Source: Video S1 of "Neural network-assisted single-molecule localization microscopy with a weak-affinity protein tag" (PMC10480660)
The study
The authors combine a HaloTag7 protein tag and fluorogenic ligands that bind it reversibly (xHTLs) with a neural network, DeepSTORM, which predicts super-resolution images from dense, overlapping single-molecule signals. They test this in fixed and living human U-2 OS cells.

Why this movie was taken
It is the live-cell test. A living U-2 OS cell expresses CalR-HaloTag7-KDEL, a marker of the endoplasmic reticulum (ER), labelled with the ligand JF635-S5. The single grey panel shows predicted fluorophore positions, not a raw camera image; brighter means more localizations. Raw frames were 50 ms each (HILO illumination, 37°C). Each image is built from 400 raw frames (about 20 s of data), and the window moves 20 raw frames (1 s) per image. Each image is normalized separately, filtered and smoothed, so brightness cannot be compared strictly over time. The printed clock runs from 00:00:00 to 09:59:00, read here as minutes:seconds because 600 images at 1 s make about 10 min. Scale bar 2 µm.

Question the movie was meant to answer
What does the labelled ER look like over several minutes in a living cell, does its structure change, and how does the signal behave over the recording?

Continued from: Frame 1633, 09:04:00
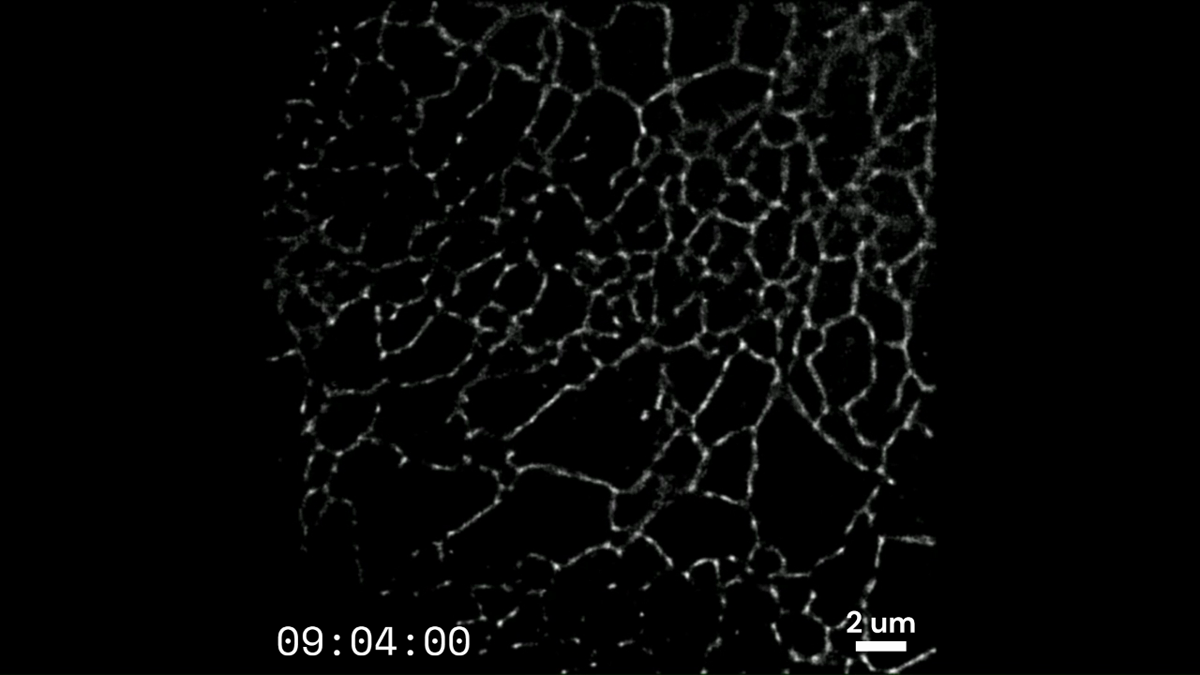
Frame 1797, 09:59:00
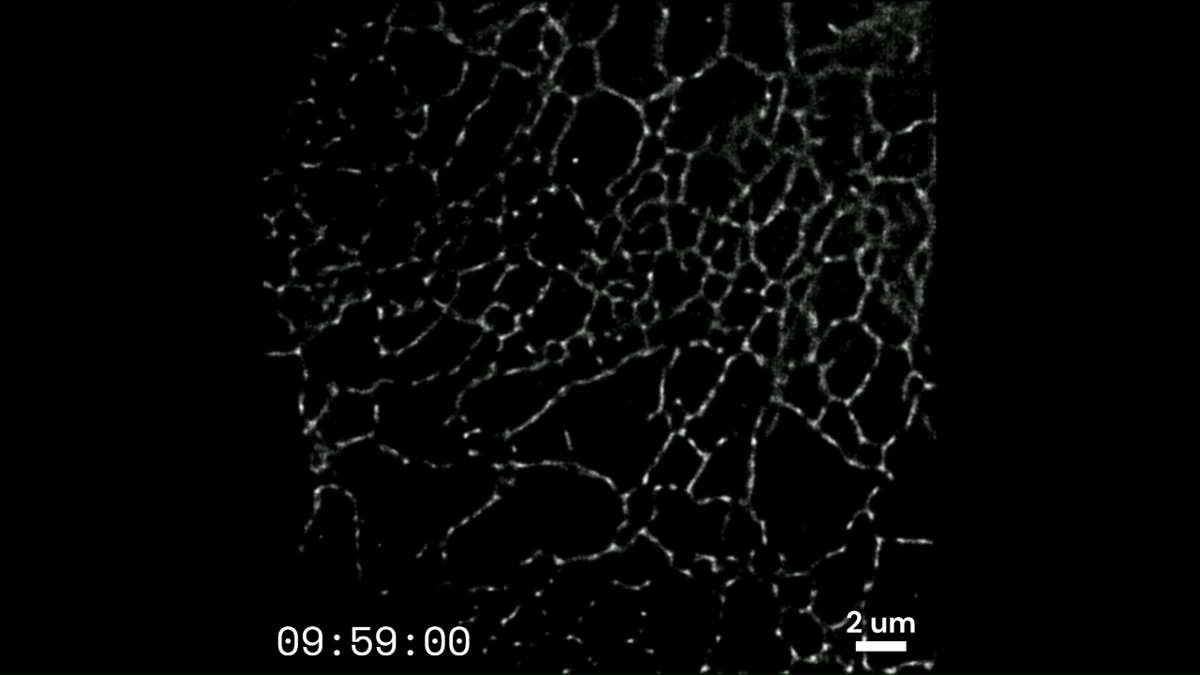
The ER ends the recording still remodelling, with mobile membrane on the right settling into straight tubules while nearby links release. There, a horizontal tubule anchors near the edge by about 9:31 and persists. Diagonal tubules emerge from blurred membrane by 9:50, probably as their ends became fixed and tension straightened them. Just below, a large polygon's wavy left wall is rebuilt, leaving a smaller, rounder polygon by 9:50-9:59.

Toward the upper right corner, diffuse signal broadens by 9:31-9:40, then partly clears to reveal walls. That favours moving tubules, though the remaining band could be a sheet. Lower down, a free-ended tubule becomes the side wall of a nearly closed polygon, while the adjacent large opening's left wall loses its upper attachment.

Over ten minutes the ER has kept a tubular layout with no clear wholesale fragmentation. Sampling has not held up equally: the right side remains well traced, but dotting has spread from the left and lower periphery toward the centre. The rescaling at 9:04 exaggerates this, yet the redistribution is real in the images, since the lower margin now contributes about 2.5% of the field's signal against 5% at the start, while the right has risen from 27% to 34%. Uneven dye or tag supply would fit, as would ER withdrawing from the edge.

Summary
The ER is one connected membrane network, seen here through a KDEL-retained HaloTag7 marker in its lumen. In animal cells generally, proteins curve ER membrane into tubules and fuse them at junctions, while microtubules and motors move them. JF635-S5 binds the tag reversibly, so fresh dye can replace bleached dye; related exchangeable ligands are estimated to leave HaloTag7 within about a second (PMC9912333).

At 0:00 the ER was a mesh of tubules and polygons, and links were gained and lost from the first 25 s. A straight tubule about 7 µm long appeared by 1:48, then shortened and by 2:20 had bent to meet a nearer wall. A ring closed at about 3:56-4:00 but had lost its outline by 4:25. A free-ended tubule reached the wall above it between about 5:25 and 5:48 while its other end came loose, clearly free by 6:10, so it moved its attachment. On the right, diffuse signal repeatedly resolved into straight-walled polygons (4:13, 5:36, 8:27) and blurred again, so moving tubules probably account for much of it.

Sampling thinned unevenly. The lower margin became dotted first, already by about 7:10, the left periphery from about 8:00, and the centre to a lesser degree by the end, while the right side stayed well traced. At 9:04 the whole image dims by about a quarter in one step without any change in layout, which is a rescaling of the image and not an event in the cell.

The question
The movie answers partly. It clearly shows a tubular ER whose links change within tens of seconds: images at 0:00, 2:20, 4:48, 7:08 and 9:59 share no raw data, yet each shows a new local layout. Connectivity looks good through 7:08, with no clear wholesale fragmentation later.

The signal supports a detailed reconstruction for about seven minutes over most of the field and a usable, uneven one to 9:59. That fits dye exchange but does not prove it, because there is no permanently labelled control and separate normalization hides any decline in localizations. The 20 s window also blurs fast movement, so individual fusion and breakage events, and their rates, remain uncertain.

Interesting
1. Small loops are often short-lived. Rings about 1 µm across or less formed and disappeared at 1:05-1:37, 3:56-4:25 and 7:30-8:17, although a loop near the last one remained through 8:44. In other cells, membrane tension shrinks ER loops until they vanish (PMC11494354); contacts may also release before fusion. I am fairly sure of the turnover but unsure of the cause. Measuring ring lifetimes with fast membrane imaging, with and without atlastin, would test this.

2. The right side stays more diffuse and changeable. It may be thicker, nearer the cell centre, richer in motors, or contain small sheets. I am moderately sure the difference is biological. Dual imaging with microtubules and a sheet marker, plus brief nocodazole treatment, would separate these.

3. The lower and left margins become dotted first, and the right side takes a growing share of the signal. Thin tubules may hold less usable tag, light or illumination may be uneven, ER may withdraw from the edge, or lumen content may bead: luminal markers sit in puncta along peripheral tubules of other living cells (PMC6742417). Sparse sampling seems likeliest, with moderate confidence. An independent ER membrane marker, raw localization counts, and recovery after darkness or added ligand would distinguish these.

